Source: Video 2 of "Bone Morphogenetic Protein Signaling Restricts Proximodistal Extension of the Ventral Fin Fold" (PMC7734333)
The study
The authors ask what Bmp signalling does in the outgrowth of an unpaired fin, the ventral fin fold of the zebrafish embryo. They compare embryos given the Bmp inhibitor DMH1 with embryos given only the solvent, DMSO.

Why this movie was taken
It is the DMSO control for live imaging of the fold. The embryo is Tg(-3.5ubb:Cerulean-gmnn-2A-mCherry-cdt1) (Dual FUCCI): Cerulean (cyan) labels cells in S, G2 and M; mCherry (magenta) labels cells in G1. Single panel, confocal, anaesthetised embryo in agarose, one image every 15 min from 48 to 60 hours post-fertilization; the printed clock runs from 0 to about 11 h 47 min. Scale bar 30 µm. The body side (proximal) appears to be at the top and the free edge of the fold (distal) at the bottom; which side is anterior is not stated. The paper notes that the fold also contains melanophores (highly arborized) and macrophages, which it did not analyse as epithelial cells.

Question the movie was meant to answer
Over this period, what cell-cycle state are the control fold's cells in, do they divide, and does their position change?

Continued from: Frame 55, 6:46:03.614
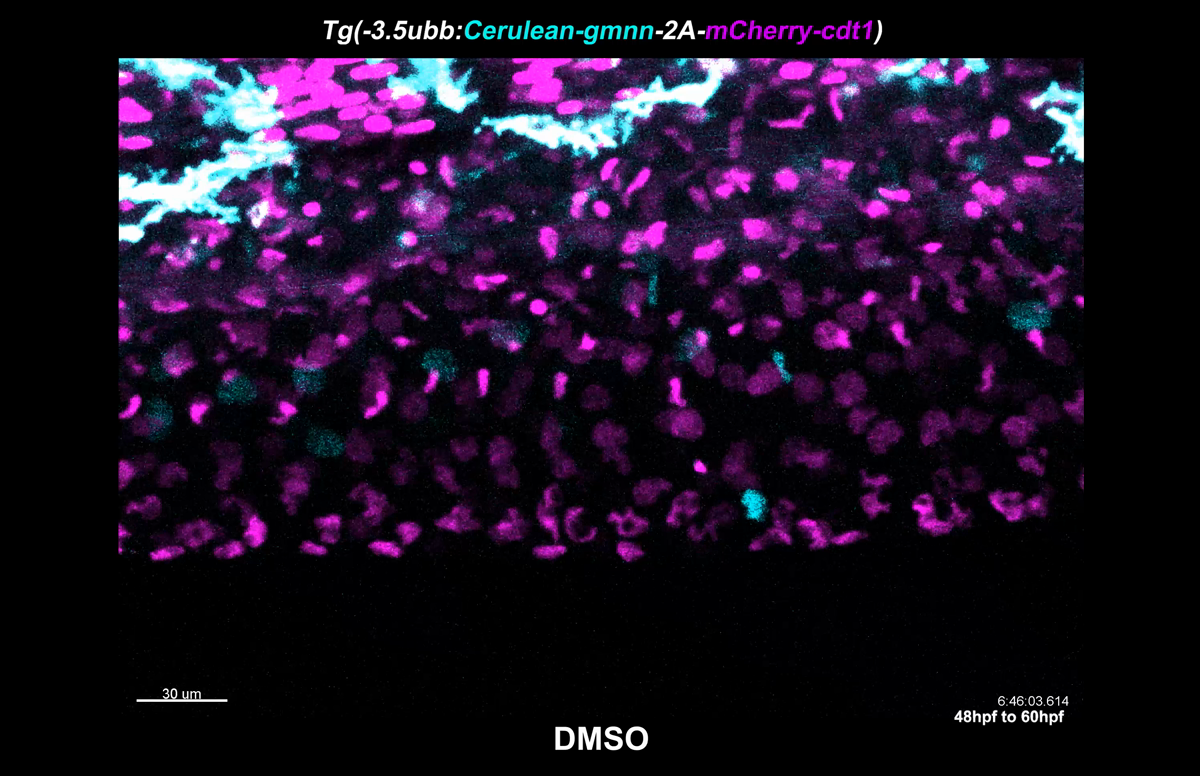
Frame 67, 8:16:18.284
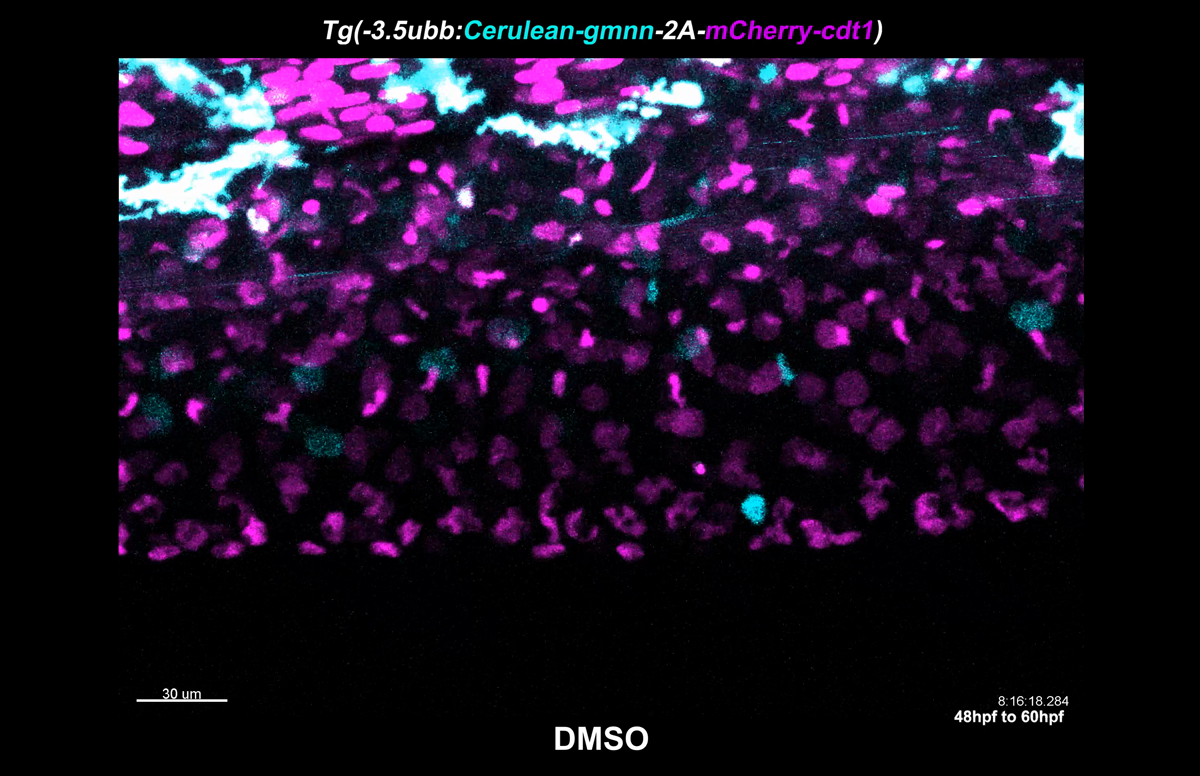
One mid-fold epithelial cell has probably entered mitosis. Its round nucleus holds compact Cerulean-geminin until 7:00, and from 7:30 a broad, faint haze fills the same place and persists to 8:15, while similar nuclei nearby stay sharp. Geminin spreading after envelope breakdown fits this better than tilting or a focus shift. No daughter pair appears yet, and one image, at about 7:15, is missing.

The marginal Cerulean nucleus becomes rounder and slightly brighter yet stays single, hours after I suggested late G2. A long G2, arrest or a dying cell now deserves equal weight. The narrow proximal Cerulean nucleus shortens into a compact oval by 7:30 and brightens, so this probable mesenchymal cell may be rounding up late in its cycle.

The mesenchymal cell that entered S phase stays Cerulean-only, and the probable mesenchyme gains little distance toward the edge, where the margin stays in G1. The small mCherry body near the margin makes no net advance.

Proximally, cells are more active: a double-signal body gathers into a compact shape and then pauses, perhaps a macrophage or pigment cell, while a small bright cell appears at 7:30 and is gone 15 minutes later. One melanophore's branch shortens into a blunt lobe, supporting local retraction.

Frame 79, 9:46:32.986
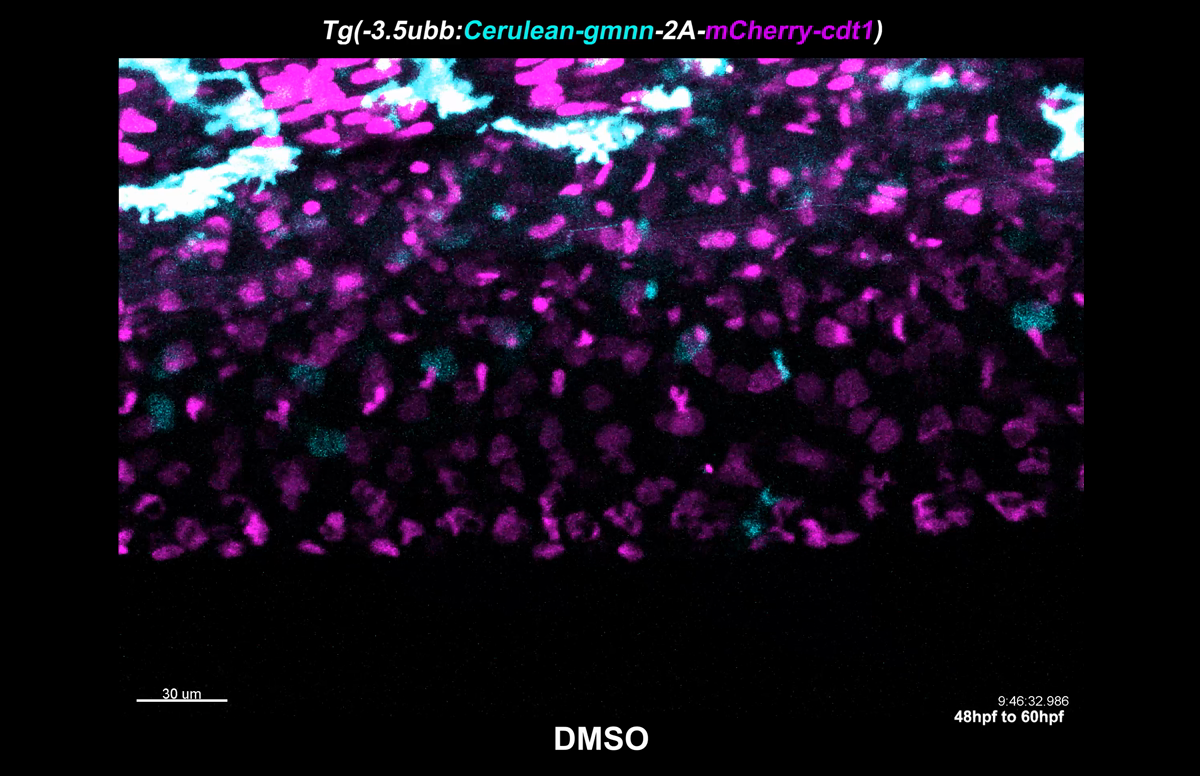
Two epithelial cells very probably divide in this interval, one of them next to the free edge. The marginal Cerulean nucleus stays compact until 8:46, then its geminin spreads into a broad, faint patch by 9:01, as expected once the nuclear envelope breaks down. Two compact signals about 11 µm apart, aligned roughly from body to edge, replace the patch at 9:46, so late G2 was right and I should drop arrest or death. Mitosis takes roughly 45 minutes after hours of waiting, while neighbouring nuclei stay sharp and in G1.

At mid-fold, a faint haze resolves by 8:31 into two Cerulean signals about 15 µm apart, lying along the fold. Both fade over the next hour, consistent with APC/C activity in early G1. They are probably the daughters I could not find for the cell that lost compact geminin.

Divisions are thus sparse and not confined to the margin, which does not visibly advance. The S-phase mesenchymal cell stays Cerulean-only and in place. Proximally, the bright double-signal bodies stretch, break up and disappear, probably motile cells leaving the imaged plane.

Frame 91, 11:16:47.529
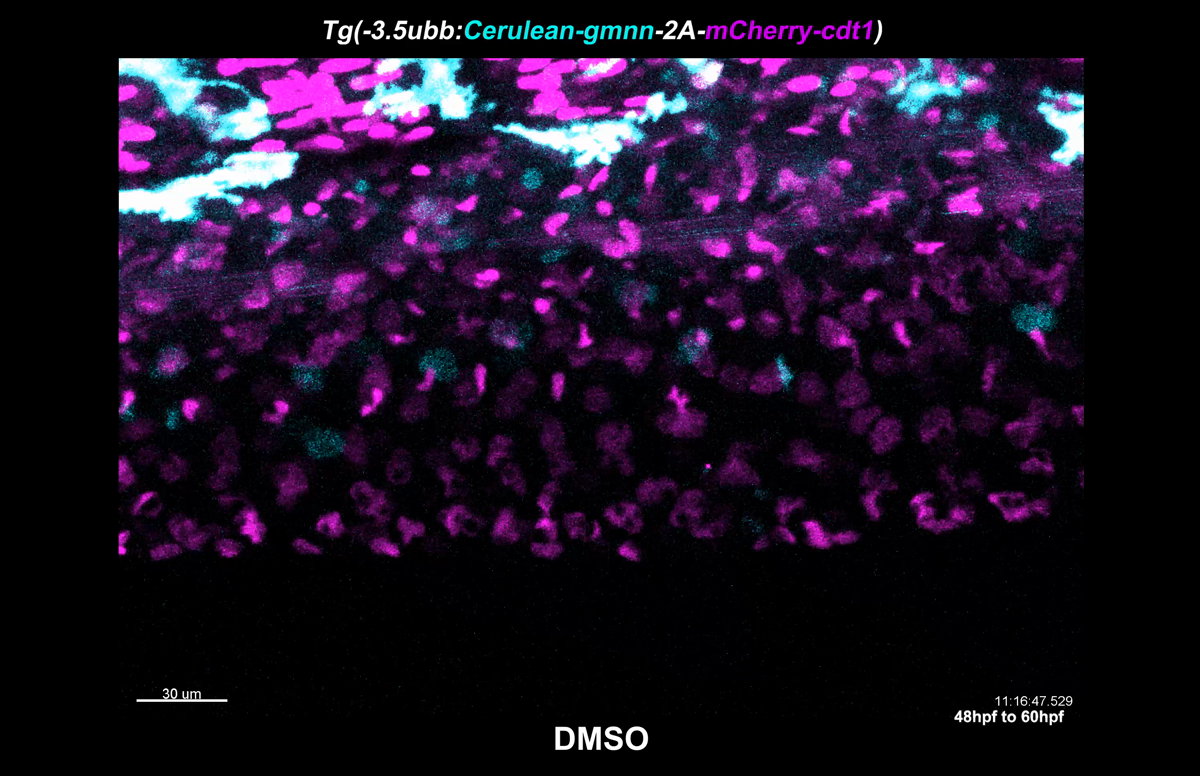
The marginal division now reaches early G1. Its two daughters condense bright Cerulean-geminin by 10:01, hold it until about 10:31, then lose nearly all of it by 11:16, as expected once APC/C is active. Neither clearly gains mCherry-cdt1 yet, which needs time in G1 to accumulate.

A second epithelial cell, in the middle of the fold, very probably divides. Its compact geminin disperses between 9:46 and 10:01, and no nucleus is visible there until two small Cerulean signals about 15 µm apart, aligned along the fold, flank its old position at 11:16. Neighbouring S/G2 nuclei stay sharp throughout, arguing against a focus shift. This mitosis lasts about 75–90 minutes, longer than at the margin.

The oval proximal Cerulean nucleus, probably mesenchymal, rounds up further until 10:15. By 10:30 its compact signal has given way to two paler ones about 8 µm apart, which fade over the next 45 minutes. It probably entered mitosis, but a fainter nucleus beside it dispersed just before and could have supplied the pair.

Elsewhere the S-phase mesenchymal cell stays Cerulean-only and in place, and the G1-rich margin does not visibly advance. The small mCherry body near it shrinks to a dot, so it may be cell debris rather than a motile cell.

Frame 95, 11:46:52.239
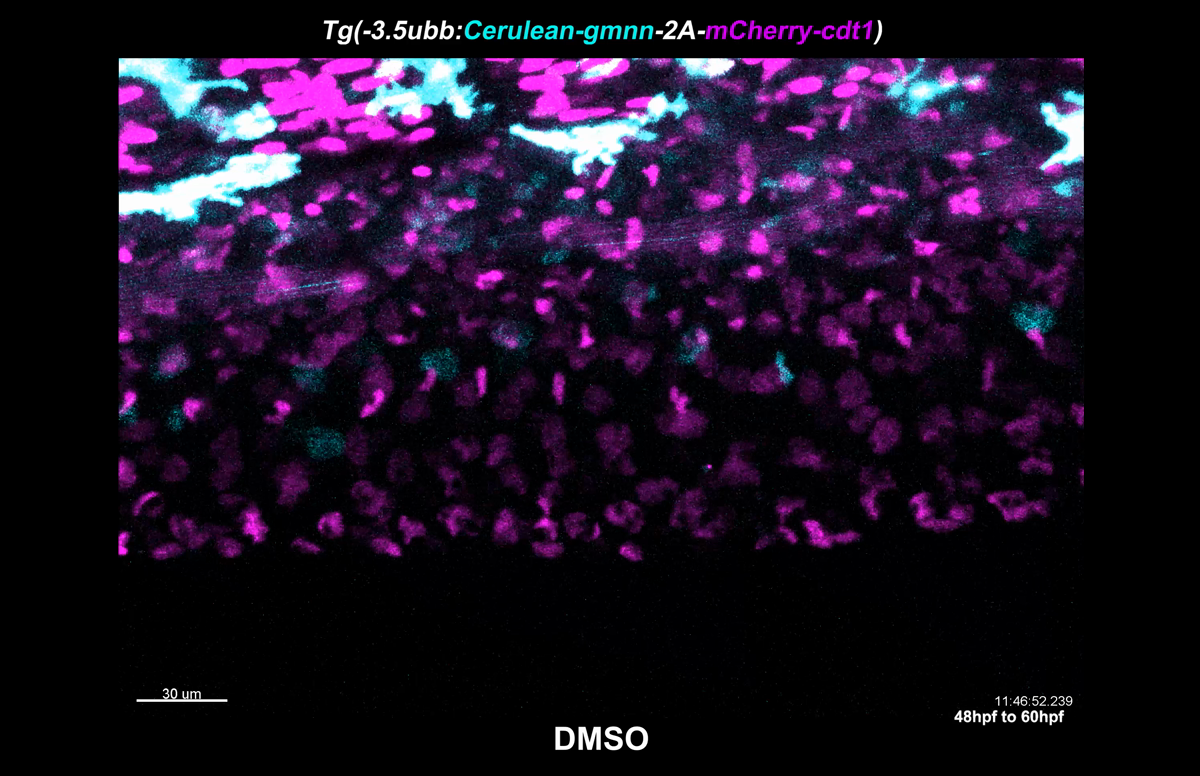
The marginal daughters complete their exit from mitosis: their last trace of Cerulean-geminin is gone by 11:31, yet neither has clearly gained mCherry-cdt1 by 11:46, so early G1 leaves them nearly unlabelled. The two younger mid-fold daughters still hold compact Cerulean about 15 µm apart, which strengthens the case for that division. The marginal pair also kept geminin for at least half an hour, so APC/C clearance lags behind separation.

Close to the body, a bright round Cerulean-positive cell about 7 µm wide stays in place until 11:31, then becomes two paler, adjoining lobes about 6 µm apart at 11:46. It moved about 10 µm in a single interval earlier, so it is probably a motile or blood cell rather than epithelium; it may be dividing or only changing shape. A small compact Cerulean signal sharpens where the oval proximal nucleus had dispersed, perhaps one daughter. A melanophore branch shortens by about 5 µm, continuing local retraction.

The S-phase mesenchymal cell and its neighbours hold position. Over nearly 12 hours, this control fold is mostly in G1, with about ten scattered divisions and only small net displacements, which argues against a proliferative zone at the margin.

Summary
The ventral fin fold is an epithelial flap around a matrix core that mesenchymal cells are known to enter, migrating along actinotrichia [PMC5805328]. Timed destruction of geminin and cdt1 makes each nucleus report its cycle phase. At the start, most cells carry mCherry (G1), especially along the free edge, and scattered epithelial nuclei carry Cerulean (S/G2/M).

About ten epithelial cells very probably divided. Daughter pairs appeared in the mid and proximal fold at 1:00, 1:45, 2:15, 4:00 (two cells), 4:30, 5:00, 8:31 and 11:16, and beside the margin at 9:46. In each, compact geminin was diffuse before it returned as two signals 10–15 µm apart; where both steps were seen, this took 45–90 minutes. Daughters followed for long enough lost it, as expected when APC/C acts in early G1.

One epithelial nucleus lost mCherry between 3:00 and 3:30 and then gained Cerulean, and one probable mesenchymal nucleus made the same switch between about 5:15 and 5:45, so both probably entered S phase. That mesenchymal nucleus shuttled along the body-to-edge axis, jumping 5–7 µm distally within 15 minutes and often slipping back. The margin did not visibly advance.

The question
The movie answers this partly. Cell-cycle state is clear: most cells stay in G1, with scattered S/G2 cells and no distal growth zone (0:00, 5:15, 11:46).

Divisions are scattered, mostly proximal and mid-fold, and seven of the ten came in the first five hours. Fifteen-minute sampling, one missing image at about 7:15, no membrane label and nearly unlabelled early-G1 cells mean some may be missed; the faintest pairs lasted only one or two images.

Net displacement is small. Shared drift of about 5 µm along the fold was mostly over by 3:00. Afterwards the margin stayed put while more proximal tissue shifted 2–4 µm toward it, and two mesenchymal nuclei gained about 7 µm over the movie. One control cannot reveal Bmp's role; that needs DMH1 embryos.

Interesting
1. At least three round epithelial nuclei, in the mid to proximal fold, keep Cerulean from 0:00 to 11:46 without dividing, and they brighten. The marginal cell also held Cerulean for nearly nine hours before dividing, so a very long S/G2 is possible, as is a pause in G2. I am confident of the persistence, not of the cause. A PCNA reporter, an EdU pulse and longer imaging would separate these.

2. Marginal G1 nuclei change from round to indented, curved or ring-like, mostly between about 2:15 and 4:00, and then keep those shapes. Actinotrichia, crowding or cell flattening may deform them, but light stress or agarose confinement could too, and mCherry dims by nearly half over the movie. I am confident of the change, with low confidence in its cause. Membrane, lamin and actinotrichia labels, plus siblings fixed without imaging, would test this.

3. The probable mesenchymal cell enters S phase while its slender nucleus keeps shuttling, so cells in the core may start a new cycle without stopping or rounding up. A second slender proximal Cerulean cell does round up from 7:30 and loses its compact signal at 10:30, perhaps in mitosis. I am fairly confident of S entry, moderately of cell identity, and unsure of that division. A mesenchymal lineage reporter with EdU and longer tracking would test both.

